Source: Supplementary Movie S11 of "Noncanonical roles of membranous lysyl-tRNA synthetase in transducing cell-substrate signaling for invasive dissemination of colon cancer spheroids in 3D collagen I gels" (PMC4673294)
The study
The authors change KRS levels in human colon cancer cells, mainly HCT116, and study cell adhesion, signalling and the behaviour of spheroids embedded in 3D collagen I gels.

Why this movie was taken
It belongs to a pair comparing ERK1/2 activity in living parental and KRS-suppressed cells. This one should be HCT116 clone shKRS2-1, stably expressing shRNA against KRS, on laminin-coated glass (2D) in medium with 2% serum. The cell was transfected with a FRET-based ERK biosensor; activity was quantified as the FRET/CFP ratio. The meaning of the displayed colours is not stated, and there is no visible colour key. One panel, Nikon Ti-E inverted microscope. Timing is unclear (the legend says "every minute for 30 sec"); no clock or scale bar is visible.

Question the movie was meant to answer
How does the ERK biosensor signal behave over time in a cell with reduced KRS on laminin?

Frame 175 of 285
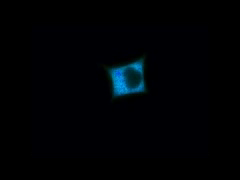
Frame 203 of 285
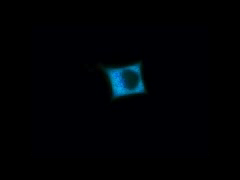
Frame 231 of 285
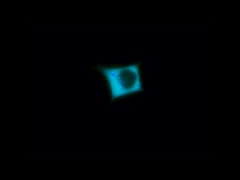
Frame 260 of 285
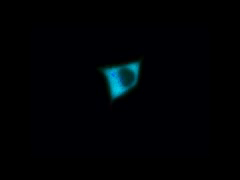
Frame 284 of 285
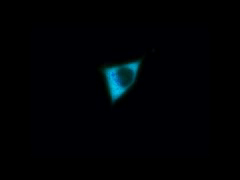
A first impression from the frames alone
The cell-wide rise in biosensor ratio comes before the lower nuclear-side corner lets go. Seen: the cytoplasmic ratio is still near its low at frames 203-211 and has clearly risen by 219-227. The lower nuclear-side corner is still sharp at 227-235, is rounding at 243 and is smooth by 251. The notes ask whether protrusion raised ERK activity, but the order also allows the reverse. Established: ERK can promote adhesion turnover through calpain, myosin light-chain kinase and paxillin/FAK phosphorylation. Inference: a cell-wide ERK rise could lower the threshold for release, and the most loaded or weakest corner would then fail first. The upper cytoplasmic tip also began extending before the rise, so tip extension, ERK rise and rear release may form one sequence. Earlier corner withdrawals happened without a rise, and this is one event, so chance is quite possible.

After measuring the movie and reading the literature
ERK signal rises before one corner retracts
In one crawling colon cancer cell an ERK activity sensor rose about three to four minutes before one trailing corner let go, but another corner had let go while the sensor was still low, so this single event cannot show that ERK caused the release.

The question was whether a cell-wide rise in an ERK sensor came before one trailing corner of a KRS-suppressed colon cancer cell let go, and whether ERK might cause such release. The second part cannot be tested here: there is no MEK block, timed ERK pulse, adhesion marker or second informative cell.

The order is real, for one of two corners. The file holds 121 distinct images; Fig S3B shows the same cell over 60 minutes, so I infer 30 seconds per image. By the paper's key, red high and blue low, blue-to-cyan is a rise. The ratio turned up at 43.4 minutes (95% 42.6-43.9) in all four zones and the nucleus. The lower nuclear-side corner began to slip at 46.3-47.2 minutes across four outline thresholds, although one shorter fit gave 45.1. Its angle opened from about 110 to 148 degrees between 48.5 and 52.5 minutes. The lead is about three to four minutes.

The other corner tells against the ERK-release idea. The upper nuclear-side corner retracted from 38.5 minutes, with the nucleus moving left, while the sensor was at its floor. The left tip was extending too, from somewhere between 37 and 42 minutes, and the lower corner was lengthening before it failed. The simplest reading, inferred, is one crawling step in which the ERK rise and the later slip both follow movement already under way. In MCF7 cells protrusions precede or accompany diffuse ERK pulses, and blocking MEK or RSK slows edge retraction in Cos7 cells, so a contribution from ERK remains possible.

Two measurements weaken the case. A 4.6% brightness step, the largest in the movie, falls inside the rise, though it reverses while the ratio keeps climbing. And the ratio correlates equally with both corners at opposite lags, as one slow event would.

The parental movie does not repeat it: three of four lower-corner withdrawals began while its colour said ERK was falling. Its colour trace is also opposite to the paper's plotted parental trace (r = -0.97, plot read by eye), whereas this movie agrees with plotted cell shKRS2-1 #3 (r = 0.96). Either that plot or that display seems inverted, or they are not the same cell; I cannot say which.

The paper plots the late rise (Fig S3A) but describes only a decline; I found no mention of corner release. Fig S2, cited by the movie legends, is a blot, and the erratum is unrelated.

Verdict: observation confirmed, cause undetermined, one event in one cell.

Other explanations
(1) ERK rise lowers the adhesion threshold and triggers release (the reader's idea). For: right order for 1 corner; MEK/RSK inhibition cuts edge retraction speed by about half in Cos7. Against: the other corner withdrew from 38.5 min with the ratio at its floor; S10 does not support it by the colour key. About 0.15.
(2) Chance overlap of slow sensor drift and a crawling step. For: one event; the same correlation (-0.83) appears for both corners at opposite lags (ratio leads the lower by 4.5 min, follows the upper by 5 min); circular-shift p was 0.00 and 0.08 in S11 and 0.14 and 0.45 in S10. The 0.00 rests on one slow event and is weak evidence against chance. About 0.25.
(3) Optical, thickness or display artefact in the rise. For: the largest brightness step falls within the rise; S10's colours run opposite to its plotted trace (r -0.97). Against: brightness reverses while the ratio keeps rising; all zones rise; plotted shKRS2-1 #3 shows the same rise (r 0.96, increments 0.83; plot read by eye), though that plot comes from the same sensor and would not exclude a thickness effect. About 0.1.

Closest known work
Nearest: PMC6220176 (opened, selected passages). In MCF7, 11 of 12 large ERK pulses followed large protrusions; lag about 5-6 min with ERK-KTR, none with the FRET sensor EKAR; signal diffuse across the cell. Same: cell-wide ERK rise around front extension. Differs: the passages read do not time a rear corner's release after ERK. New here: only that order, once, in one KRS-suppressed HCT116 cell.
PMC6635457 (opened, selected passages): ERK-RSK acts on myosin phosphatase; inhibition slows protrusion and retraction. Differs: population inhibitor data, not single-cell timing.
PMC9573968 (opened, selected passages): review of ERK pulses, contractility and migration.
Abstracts only: PMC2788567 (ERK regulates adhesion disassembly), PMC6863396 (membrane tension and rear retraction).

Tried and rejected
Duplicate frames as the cause of the order: removed, order unchanged. Local rise: all zones rise. Threshold choice as the cause: lower-corner onset stays 46.3-47.2 min over four thresholds. My first wording 'no brightness change' was withdrawn: there is a 4.6% transient. My first statement that the left tip began at 38-40 min was widened to 37-42. Cross-correlation as proof: opposite lags for two corners. S10 as a replicate: sign contradictory.

